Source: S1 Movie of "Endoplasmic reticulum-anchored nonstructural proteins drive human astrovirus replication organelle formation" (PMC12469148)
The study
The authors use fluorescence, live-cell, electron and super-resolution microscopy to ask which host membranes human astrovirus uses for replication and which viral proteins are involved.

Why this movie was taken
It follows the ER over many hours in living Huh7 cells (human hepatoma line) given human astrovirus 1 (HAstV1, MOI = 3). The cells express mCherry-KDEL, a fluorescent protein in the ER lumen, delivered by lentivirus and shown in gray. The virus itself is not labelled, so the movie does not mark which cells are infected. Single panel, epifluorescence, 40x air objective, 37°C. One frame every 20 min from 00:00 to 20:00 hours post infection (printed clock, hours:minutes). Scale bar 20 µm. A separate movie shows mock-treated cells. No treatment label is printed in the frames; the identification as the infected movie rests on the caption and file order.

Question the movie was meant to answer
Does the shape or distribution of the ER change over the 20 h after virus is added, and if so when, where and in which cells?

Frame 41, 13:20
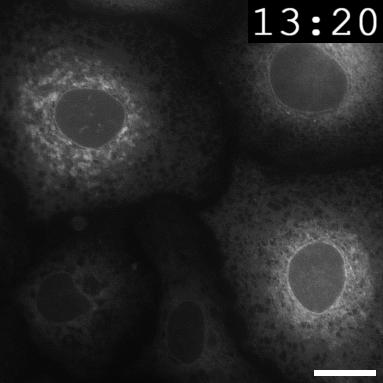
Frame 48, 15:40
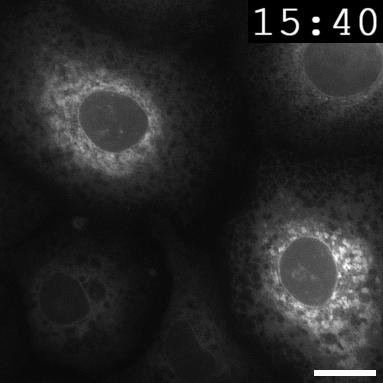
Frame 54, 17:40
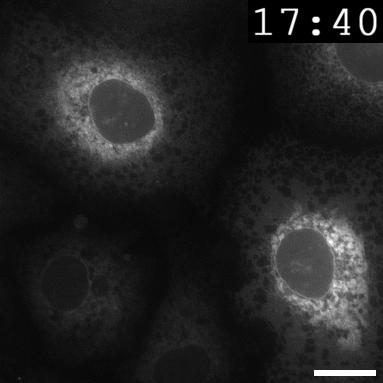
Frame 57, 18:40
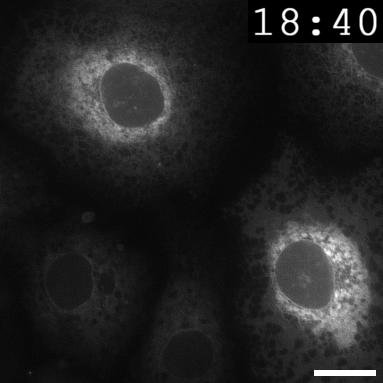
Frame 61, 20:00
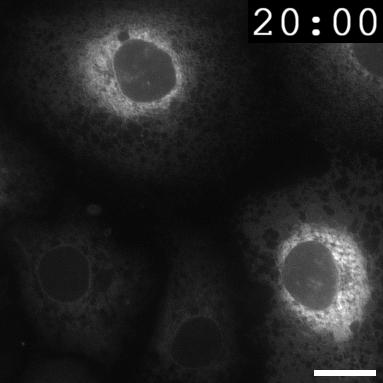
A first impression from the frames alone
Coarse clumps are a transient stage that becomes a finer, denser, compact ER mass. Seen: the left ER is coarsest at about 12:00-14:00 and forms a finer ring by about 15:40-17:00. The lower-right ER is coarsest at about 14:00-16:20 and becomes a smoother crescent by 18:40-20:00. Both cells show the same order on shifted clocks, with the coarse stage lasting a few hours in each. Inference: ER domains may first cluster locally and then fuse or pack into a mature replication compartment, so endpoint imaging at 20-24 h would miss the intermediate. Focus drift could soften texture, but it would have to act on the two cells at different times.

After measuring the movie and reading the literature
Clumpy ER packs into a dense perinuclear mass
In the two cells that changed in one astrovirus-treated movie, the endoplasmic reticulum first became coarsely clumped and then packed into a smoother, tighter mass beside the nucleus, the second cell following the first by about two to two and a half hours.

Three tests the strong claim needs could not be run: z-stacks for overlap in depth, FRAP or correlative EM for fusion, and a viral label for infection of these cells. The claim kept is descriptive and covers 2 of 2 remodelling cells, of 3 bright cells measured, in one field.

In both, smooth ER becomes coarsely clumped and then a tighter perinuclear mass. Detrended mid-scale contrast rises nearly twofold, peaks at 13:20 and 15:40, and falls to about three quarters of peak. This fall holds in all 7 ring and detrending settings, with a lag of 120-160 min between the cells. Bright area then shrinks and its outline smooths. The same texture measure stays at or below 0.034 in the mock cell and 0.040 in the upper-right cell, against peaks of 0.062 and 0.066. The upper-right cell's infection status is unknown.

Several measures go against a simple 'coarse then finer' reading. Undetrended texture does not fall. Autocorrelation length keeps rising. Coarse contrast partly rebounds at the end in the left cell. Island count and solidity also vary in smooth frames. Contrast does not return to baseline. The fair wording is weaker clumps within a denser mass.

Focus drift alone is unlikely: simulated blur removes fine detail first, while the real frames lose clump-scale contrast most, and the cells change at different times. Nuclear spots do fade late in both cells, so added haze from a thicker mass, or slight defocus, may contribute. Signal rises near the nucleus and falls further out, consistent with inward packing, though in the lower-right cell most outer loss comes after clumping. I withdraw conservation of total signal, which the frame edge confounds. Whether clumps fuse is untested.

The paper already reports the order: fragmentation from 12 hpi, stronger at 14-18, condensed perinuclear aggregates by 20-24. Fig 2B shows these cells and Fig 2C and S3 Movie show islands joining the mass. TEM covers 12-24 hpi in other cells, so the intermediate period was not left to endpoint imaging. At least 1 of 3 fixed Huh7 cells at 24 hpi still has separate clumps, so compaction by then is not universal. The blot for unchanged ER protein is from Caco2.

The nearest outside work, on Zika, resolves clustering, merging and perinuclear convergence live. What remains new is a lag and a transient contrast peak in two cells. Aligning many labelled cells to their own onset in z-stacks would test whether it generalises.

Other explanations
1. Whole-field focus drift as sole cause (under 5%). Against: peaks about 1-3 h apart in one field; blur removes the fine band most (sigma 1.5: 0.40/0.64/0.82), opposite to the data; peripheral fine texture ratio 1.13 and 0.96. For a minor part: nuclear spots fade late in both cells, and lower-right nuclear-edge sharpness dips to 0.187 at f58.
2. Haze or overlap from a thicker mass hiding persisting clumps (about 50% as a contributor). For: contrast falls in all bands, mean rises 14% and 6%, nuclear spots fade. Against haze alone: absolute texture SD also falls, to 0.89 and 0.87. Needs z-stacks; not excluded.
3. Cell movement or contraction packing the ER (about 15%). For: the left cell migrates late. Against: peripheral ER remains spread. Cell outlines were not measured.
4. General stress or phototoxicity (about 10%). Against: mock and upper-right cell stay smooth. The upper-right cell's infection status is unknown.
5. Rising reporter alone (under 5%): the mock brightens from 62 to 89 without clumping.

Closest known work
Nearest outside the source: PMC10754076 (opened, passages): live super-resolution of Zika shows multisite ER clustering, growth, merging, inward movement and perinuclear convergence. Same order; differs in virus, HeLa cells, optics and pace (about 16-28 hpi), and it resolves merging, which this movie cannot.
PMC12469148 (source, opened): same cells and same order. Left as new: only the measured 120-160 min lag between 2 cells and the transient contrast peak.
PMC11915877 (opened, passages): JEV NS1 concentrates perinuclear ER; not astrovirus.
PMC11271882 (opened, passages): astrovirus N-terminal protein at perinuclear ER; fixed cells in the passages read.
PMC6083906 (abstract only): reovirus proteins remodel ER.

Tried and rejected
Undetrended CV and coarse power: dominated by the radial profile. Autocorrelation length: rises to the end even detrended, and counts against 'finer'. Island count and solidity: not specific, since smooth frames also score. Total-signal conservation: my first draft claimed it; withdrawn, because the lower-right total rises and its zone is cut by the frame edge. 'Most' or 'some' clumped cells at 24 hpi: narrowed to at least 1 of 3 by eye. Nuclear-edge sharpness returned NaN in a check, redone in a check. Lower-right nuclear mask inflates near frames 19-22; unused. Mock first measured with a different detrending, now repeated with the same metric on an approximate ellipse. S3 pixels not measured because of burnt-in outlines.

